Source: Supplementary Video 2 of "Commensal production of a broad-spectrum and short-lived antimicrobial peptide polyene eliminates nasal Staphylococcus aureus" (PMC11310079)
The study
The authors describe epifadin, an antimicrobial compound made by the nasal Staphylococcus epidermidis strain IVK83, and test how it acts on Staphylococcus aureus.

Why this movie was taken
It is the control of a pair of time-lapse movies. S. aureus USA300 JE2, pre-stained with FM4-64, was placed on an agarose pad (TSB/PBS 1:10) on which 2 µl of DMSO extract from the mutant IVK83 ΔefiTP, which makes no epifadin, had been spotted and dried. Cells were filmed near the extract spot at 30 °C. The pad contained FM4-64 (red, membrane dye) and Sytox Green (green, visible only if the membrane barrier fails). Panels are not labelled; they appear to be, left to right, FM4-64, Sytox Green, and bright-field overlaid with fluorescence. Filming began 15 min after spotting; one frame every 5 min; printed clock (h:min:s) 00:00:00 to 03:55:00. The bar has no printed value; it is probably 5 µm, as in the matching still figure.

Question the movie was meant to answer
What happens to the cells, and to the red and green signals, over about 4 h on the control extract?

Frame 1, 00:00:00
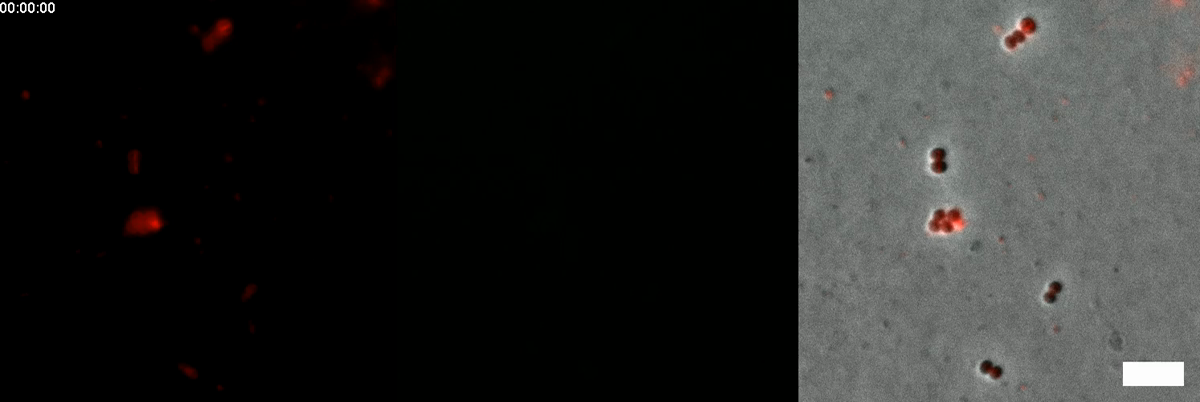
These Staphylococcus aureus cells are round cocci bounded by a single membrane inside a thick peptidoglycan wall. The membrane holds the ion gradients that power the cell and keeps its contents in. To divide, a coccus builds a septum across its middle, then splits into two daughters that often stay attached. Each plane is known to lie perpendicular to the previous one (PMC7427965), so descendants form clusters rather than chains. FM4-64 inserts into membrane lipid and outlines this barrier, whereas Sytox Green reaches and lights up DNA only once the barrier fails. Because the ΔefiTP extract lacks epifadin, the experiment asks whether DMSO and the strain's other extracted products harm the cells by themselves, or leave them able to grow on this dilute medium.

At the start, 15 min after spotting, the 13 cocci appear to have intact barriers: they are dense and sharply bounded in bright field, and no Sytox signal is evident. They form three pairs, a row of three and a cluster of four. Some have probably already built septa: FM4-64 marks a line along the long axis of the pair above the cluster, crossing both cocci, and another across the large end coccus of the row. FM4-64 labels the groups unevenly; the intense patch beside the cluster and the specks between cells are probably dye aggregates or shed membrane material. Dye exclusion shows integrity, not growth, which only later frames can test.

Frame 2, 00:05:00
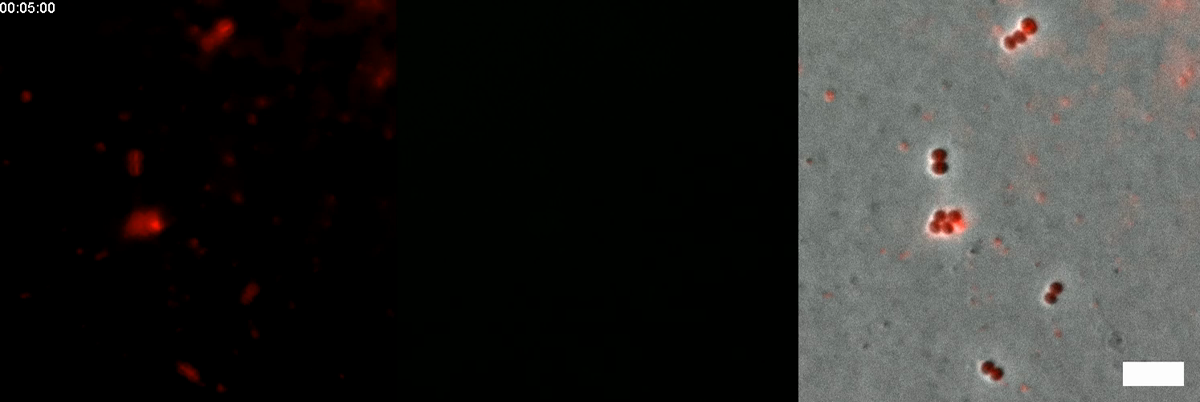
The S. aureus cells keep their membrane barrier closed over these five minutes, and none visibly divides: the same pairs, row and small cluster remain, dense and sharply edged, still without Sytox signal. That is too short a time to judge growth. Even in rich medium at 37 °C S. aureus needs roughly 25 to 30 minutes to double, and it should be slower at 30 °C on this dilute pad. The pair above the cluster keeps the FM4-64 line along its axis, probably septa that still await splitting of the outer wall.

FM4-64 signal rises in the cells, roughly doubling in the dim pairs, and also in the specks and as a faint haze in the cell-free agarose. Because cell-free material brightens too, and fine detail in the cells softens, a focus shift probably contributes, together with dye from the pad still partitioning into membranes and other hydrophobic material, rather than cells making new membrane. FM4-64 fluoresces strongly once in lipid, so brighter cells with Sytox still excluded are no sign of damage.

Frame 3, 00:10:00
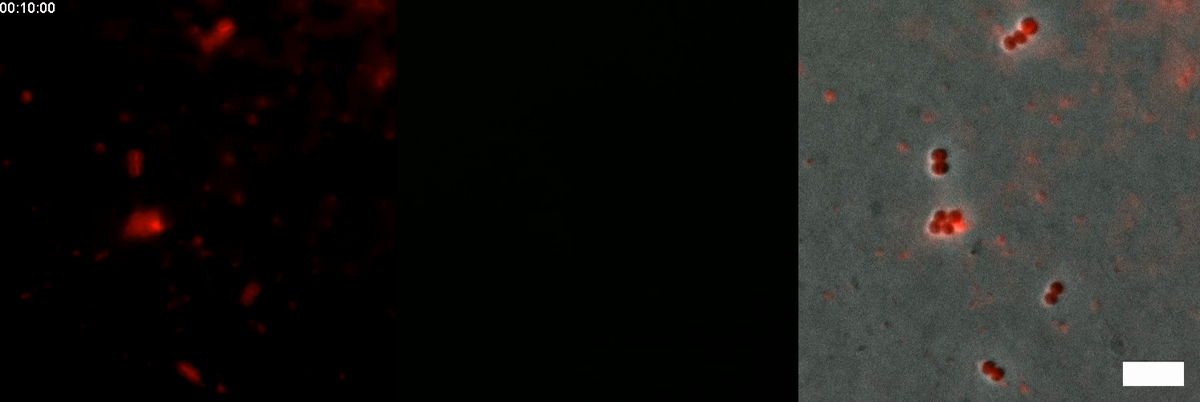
The S. aureus cells still hold their barrier closed 25 minutes after the control extract was spotted: every coccus stays dense and sharply edged, and Sytox remains excluded. So neither DMSO nor the mutant's other products causes rapid permeabilisation in this field. No cell has split, and the groups keep their arrangement; any enlargement is only a few percent, too little to separate from changing bright-field exposure. They may be in lag, adjusting to dilute nutrients and 30 °C, or already growing slowly; slowed growth cannot be excluded yet. The septal line in the pair above the cluster persists.

FM4-64 continues to rise slightly in the cells, but the clearest gain is in the cell-free haze and specks. The haze grows while detail in the cells softens, which fits a focal plane moving toward material on the pad, with further dye partitioning possible; it does not report membrane synthesis. The dimmer bright-field background makes the overlaid dye look stronger, so only the fluorescence panel is a fair guide.

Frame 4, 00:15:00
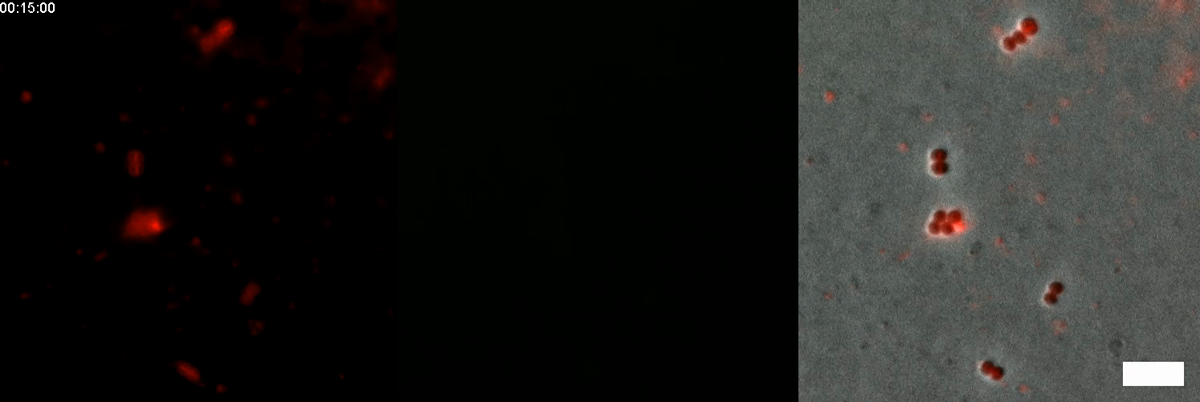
The S. aureus cells remain intact 30 minutes after spotting, and some stand late in their division cycle. In the pair above the cluster FM4-64 marks a line that runs along the pair's axis and crosses both cocci, probably septa already built perpendicular to the older plane between them; the large end coccus of the uppermost row also carries one. No coccus has split, and Sytox is still excluded. The cells are at most a few percent to a tenth larger than at the start, near the limit of these images, so slow growth, a short lag or mild inhibition by the extract would look alike so far.

The FM4-64 haze and many specks in the cell-free agarose have faded since the last frame, while the cells dim only slightly. Steady dye uptake by material on the pad would not reverse, so a focus shift is the more likely cause of these swings. The cells keep their stain and their barrier, so the slight dimming is no sign of membrane loss.

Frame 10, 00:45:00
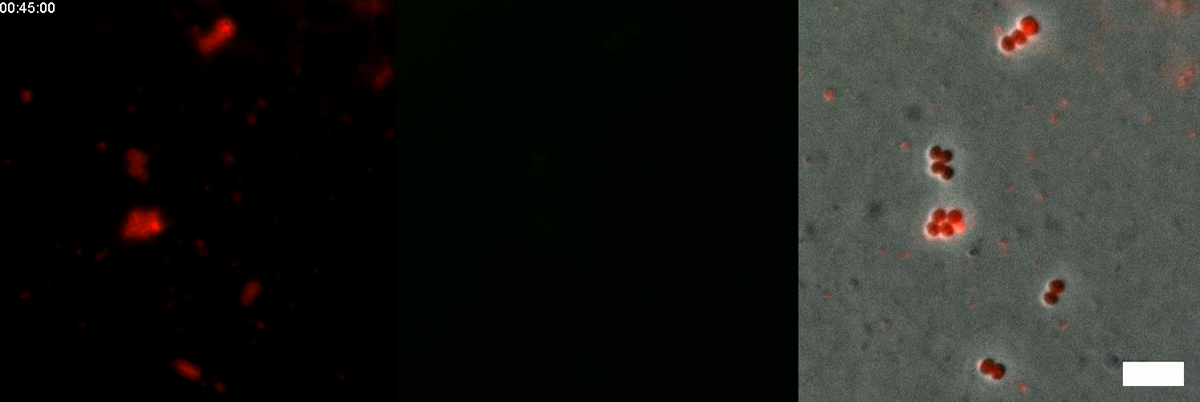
The S. aureus cells are now completing division on the control extract. In the pair above the cluster, the upper coccus splits between 30 and 35 minutes and its partner by 40, turning two cells into four along the line FM4-64 had marked, which confirms that line as septa. These new planes lie roughly perpendicular to the one between the two original cells, the alternation that builds clusters.

The splits appear from one frame to the next, consistent with the rapid "popping" known in S. aureus (PMC4999543): the outer wall over a finished septum fractures and the daughters hinge apart but stay attached. The septa predate this interval, so the splits alone give no growth rate. But the cells also enlarge: by 30 minutes, still undivided, all groups cover roughly 15 to 20 percent more area than at the start, so they have probably been growing since early on, without a long lag.

The other groups have not clearly divided, probably because they are at earlier cycle stages. Short FM4-64 lines now appear inside cluster cells, probably their own septa. Sytox shows at most a trace over some cells, too weak to indicate barrier failure.

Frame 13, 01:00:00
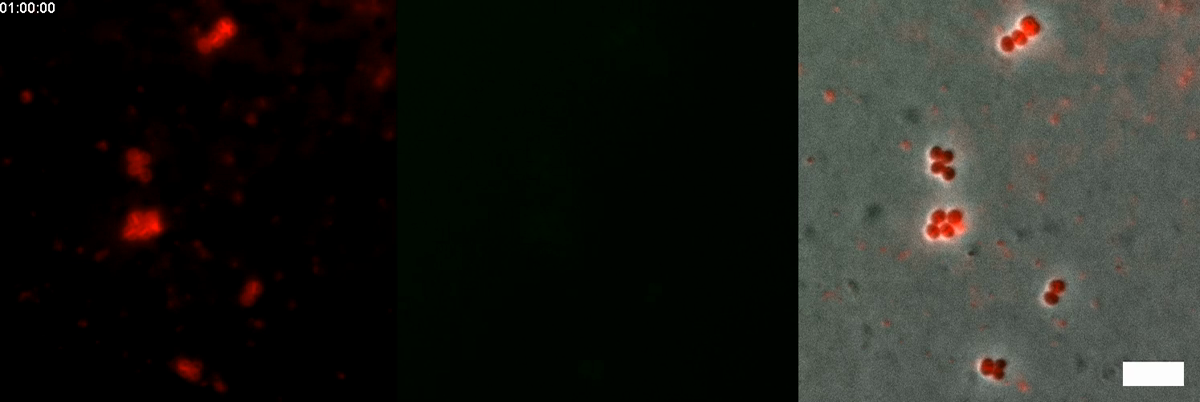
A second S. aureus group is now completing division: in the lowest pair, one coccus is still single at 55 minutes and appears as two daughters at 60, side by side across the pair's axis. Its partner has not clearly split, so the pair has become three cells. As in the first quartet, the new plane lies roughly perpendicular to the older one, and sisters separate a little out of step, probably because each finishes its septum and fractures the wall over it independently.

Division in a second, separate group makes a general block by the control extract less likely, although this septum may also have been started before filming. The quartet stays at four cells, as expected only 20 to 30 minutes after its splits, and the remaining groups show no clear division.

Sytox stays excluded from the cells, so division has not breached the barrier. FM4-64 brightens in cells and surrounding haze together, so it does not report membrane growth.

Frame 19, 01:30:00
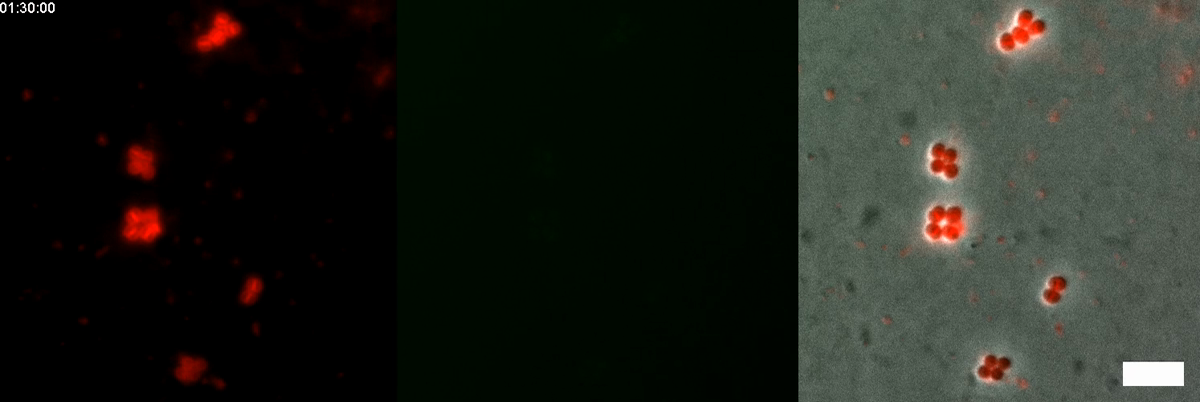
The S. aureus cells are still completing divisions on the control extract. In the uppermost group, the large end coccus splits between 60 and 65 minutes into two daughters lying across the row's axis, which swing further apart by 90; FM4-64 had marked a line across it from the start. The lagging coccus of the lowest group splits between 65 and 70 minutes, bringing this former pair to four cells; its sister divided by 60, so the two were 5 to 10 minutes apart. Three separate groups have now divided, making a general division block by DMSO or the mutant's other products unlikely.

The first quartet adds no cells but covers about a fifth more area than at 60 minutes, and FM4-64 now marks lines across some of its cells, as it does in the cluster. These are probably septa for the next round, which would mean growth beyond finishing old septa; overlapping membranes could look similar. The cluster swells into a compact square of four, and the lone pair stays two cells, though it too enlarges.

Sytox remains excluded. FM4-64 dips and recovers in cells and specks together, so this is not membrane turnover.

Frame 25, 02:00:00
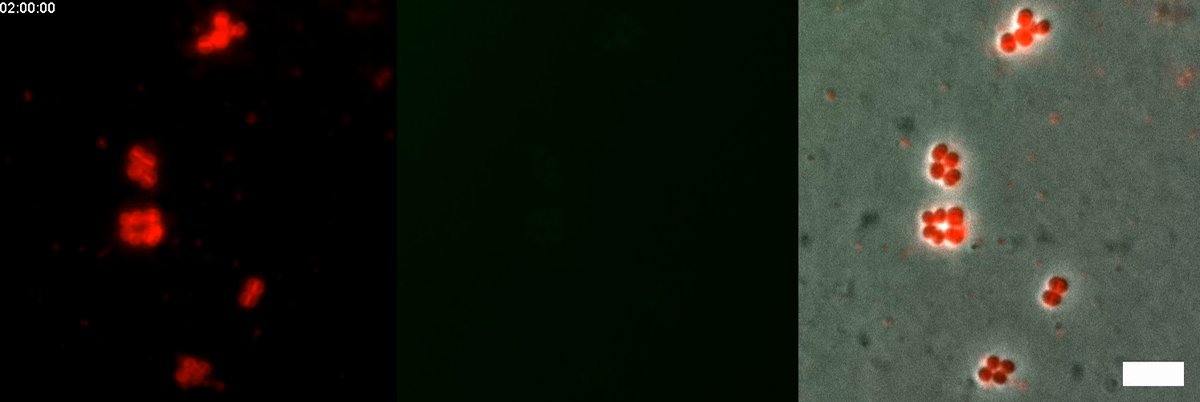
The S. aureus cells continue to grow and divide on the control extract, and the cluster now adds daughters. Its upper-left coccus splits by 110 minutes and the one below it by 120, taking the square from four cells to about six, while the opposite two are large but not clearly separated. FM4-64 had marked a line across the first of these since about 40 minutes, so a septum can apparently wait over an hour before the wall over it splits.

In the uppermost group, the outer of the two daughters born by 65 minutes divides by 115, only about 50 minutes later and the first division in view by a cell born on this pad.

The first quartet stays at four cells but lengthens, and FM4-64 lines across its cells sharpen, probably because membrane folds in on both sides of each new septum. These cells were born at 35 to 40 minutes, so they have enlarged and probably started septa entirely on this pad; their cycle is already at least 80 minutes, as dilute medium at 30 °C could explain.

The lone pair stays two cells, though an FM4-64 line along its axis suggests septa. Sytox shows only a faint trace over some groups, so their barriers hold.

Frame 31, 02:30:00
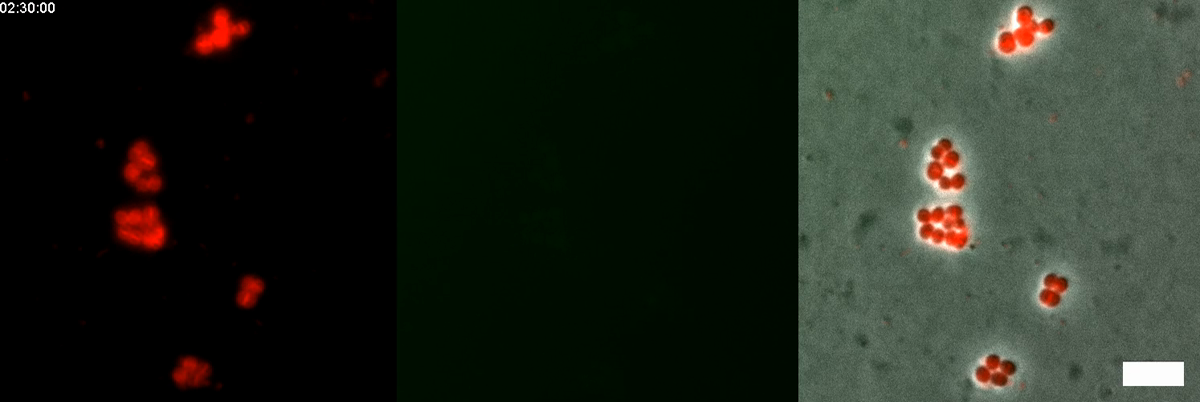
The S. aureus cells now complete a full cell cycle in the first group. In the quartet, the lower-right coccus splits by 125 minutes and an upper one by 130, making six cells. They were born at 40 and 35 minutes, so they enlarged, built septa and separated entirely on this pad, in roughly 85 to 95 minutes. This rules out mere completion of old septa and supports reading the earlier FM4-64 lines there as septa; the line still crossing an undivided sister probably marks the next split.

The lone pair finally divides: its upper coccus resolves into two by about 145 minutes and the lower one is broadening, with the new plane along the axis FM4-64 had marked. Both cocci had enlarged steadily beforehand, so the delay looks like a different cycle stage or late wall splitting, not death. In the cluster the two remaining large cocci split by about 130 to 135 minutes and a further daughter appears by 150, giving about nine cells, while the uppermost and lowest groups add none clearly. Sytox remains excluded, so growing cells keep their barriers.

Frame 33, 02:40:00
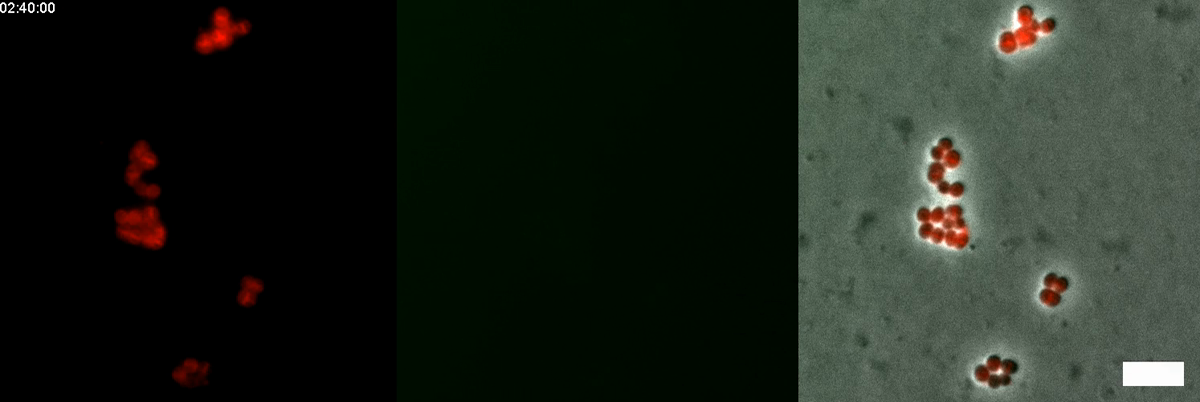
The S. aureus cells complete a full cycle in the lowest group too: in its quartet, the broad lower coccus resolves into two daughters by 155 minutes, making five cells. Its mother was born there by 60 minutes, so it grew, built a septum and split in roughly 90 to 100 minutes, close to the first quartet's timing. Sustained growth on the control extract is therefore not peculiar to one group. In the uppermost group the middle coccus broadens abruptly at 155 into a paler block, probably a split that pushes a daughter out of focus.

In the first group, the two lower-right daughters swing away from their relatives, opening the cluster into a hook while staying attached at one end. Growing cells probably push against each other until a wall contact partly gives way. Six cells remain clear: an FM4-64 line still crosses one undivided upper coccus, probably a septum, and the large coccus at the bend begins to show two membrane-bounded halves. The former lone pair stays at three.

FM4-64 dims in all groups together while its outlines sharpen, so focus is likelier than membrane loss. Sytox remains excluded, so barriers hold.

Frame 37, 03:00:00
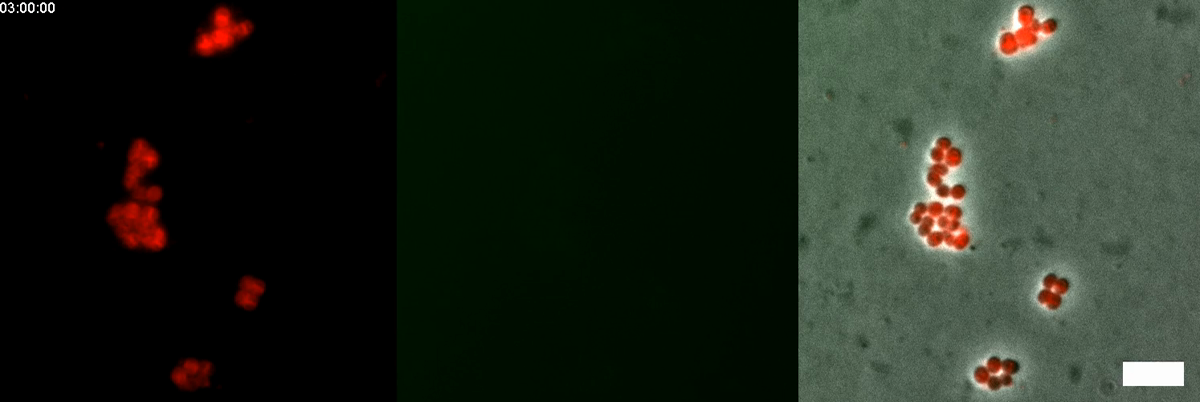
The S. aureus cells keep multiplying on the control extract, as laggards catch up with their relatives. In the first group, the large coccus at the bend of the hook pinches at 165 minutes and is two by 170, making seven cells. Born by 40 minutes, it took about 125 to 130 minutes, against 85 to 95 for its faster relatives. The upper coccus crossed by an FM4-64 line is still undivided, about 145 minutes after birth; since its line has been visible for more than an hour, its delay may lie in splitting the wall rather than in building the septum.

In the cluster, a daughter born by 110 minutes divides by 165 and one born by 120 divides by 180, cycles of only 55 to 60 minutes, while their sisters stay single. The cluster reaches about eleven cells, bulging outward as they crowd. The former lone pair's lower coccus notches at 180, giving four cells; FM4-64 already shows a crossbar at right angles to its first line, probably a next septum built before the wall over the first has split. The uppermost and lowest groups add none clearly.

FM4-64 brightens in all groups together, so this is not membrane growth. Sytox stays excluded from dividing and undivided cells alike.

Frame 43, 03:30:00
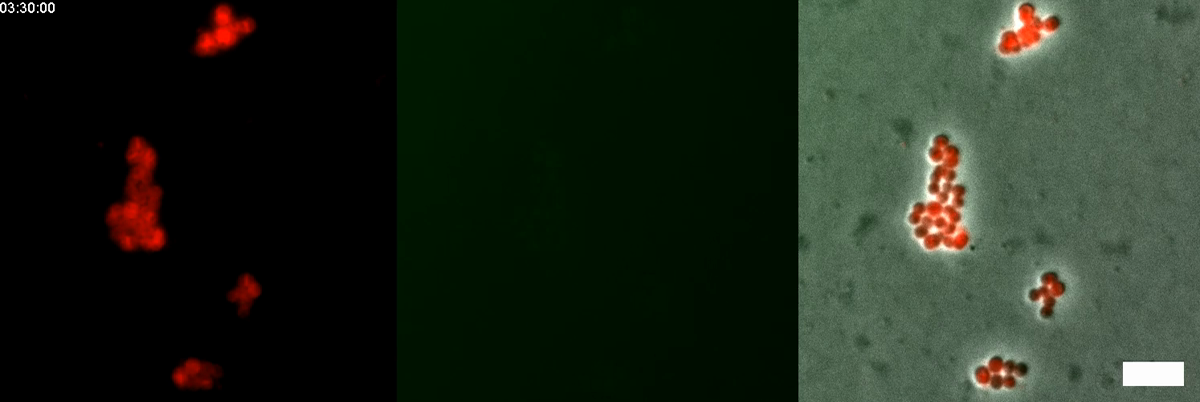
The S. aureus cells separate in a burst on the control extract, with about ten splits between 180 and 195 minutes. At the open end of the hook, the two daughters born by 125 minutes split together by 185, a cycle of about 60 minutes, and their offspring close the gap to the neighbouring cluster, so the two lineages become one microcolony. The two halves at the bend also divide by 185 to 190, only about 20 minutes after they parted, and the upper coccus long crossed by an FM4-64 line splits by 190.

Twenty minutes is too short for a whole cycle, so those cells had probably built their next septa before the previous wall split. The groups' projected area grows little meanwhile, so the burst probably releases divisions already prepared rather than showing faster growth, although overlap hides some area.

The former lone pair's lower coccus separates by 185, one half already as two, and the other half splits by 195, giving about six cells. The lowest group adds a cell by 195, and a large coccus in the uppermost group opens by 210.

FM4-64 stays strongest in the uppermost group, as it was from the start. It weakens most in the groups that have grown most, so growth probably dilutes it among daughters, although dye from the pad and cell depth also matter. Sytox remains excluded throughout.

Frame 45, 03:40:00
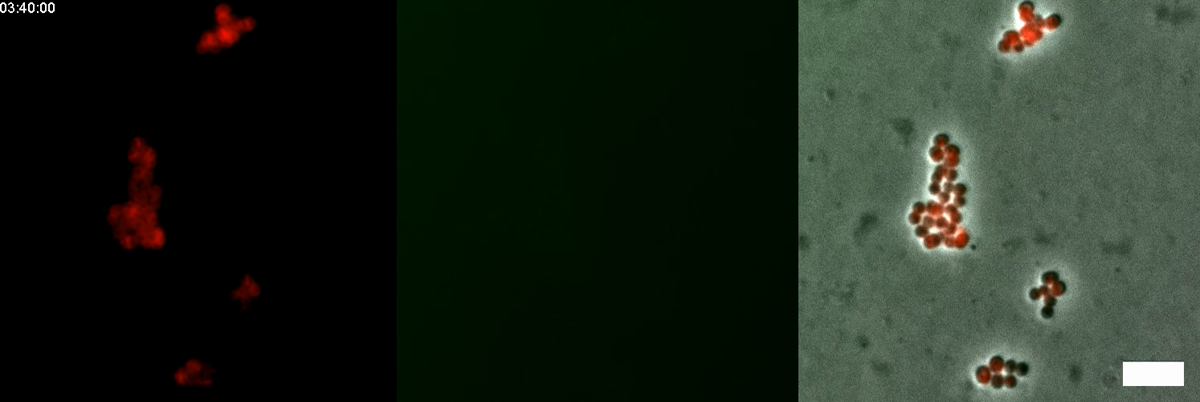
The S. aureus cells divide only a little more in these ten minutes, after the burst just before. In the microcolony, a large coccus on the side of the old cluster facing the hook resolves into two by 220 minutes; it was born by 110, so it took about 110 minutes, whereas its sister needed only 55. In the uppermost group the large end coccus, already notched, opens into clearly separate daughters by 215. Every other coccus stays dense and sharply edged. With roughly 40 to 45 cells in view, two or three splits in ten minutes fit an average doubling of about two hours, and the uneven sisters show how far relatives have fallen out of step. Crowding could hide further splits.

FM4-64 dims by about 40 percent in all groups together, too quickly and without the divisions needed for growth to dilute it, while outlines around the microcolony's cells become crisper, so a focus change is likely. Sytox remains excluded, so this is not membrane loss. The uppermost group still holds the most dye, and the end cells of the two lower groups hold little, which remains compatible with slower dilution by growth over the preceding hours.

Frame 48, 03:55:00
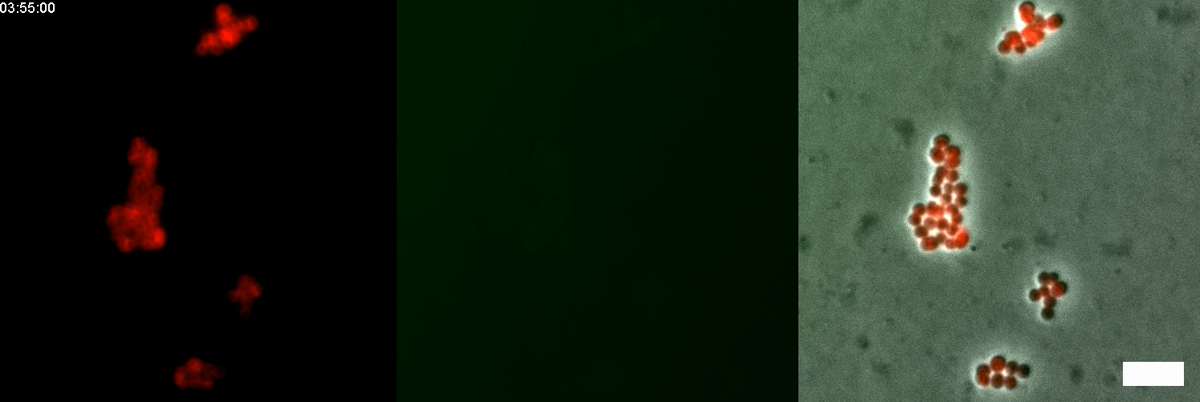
The S. aureus cells are still dividing at the end of the control film. In the former lone pair's group, the top coccus resolves into two side-by-side daughters between 230 and 235 minutes, about 90 minutes after its birth. The leftmost coccus of the lowest group splits then too, about 165 minutes after its own, and a sister born with it has still not divided. The crowded microcolony shows no clear new split.

FM4-64 dims further by 225 minutes, then rebounds in all groups above its level at 220, so neither bleaching nor membrane loss explains the dip; focus is the likelier cause.

Over almost four hours, 13 cocci have become roughly 45 to 50, a little under two doublings on average with very unequal cycles. The Sytox panel has brightened slowly over the whole film, but as a diffuse haze that also covers cell-free agarose; the cells stand only a trace above it, with no bright DNA and no lysed cells. DMSO and the mutant's other products therefore allow growth with barriers intact, though without an extract-free pad mild slowing cannot be excluded.

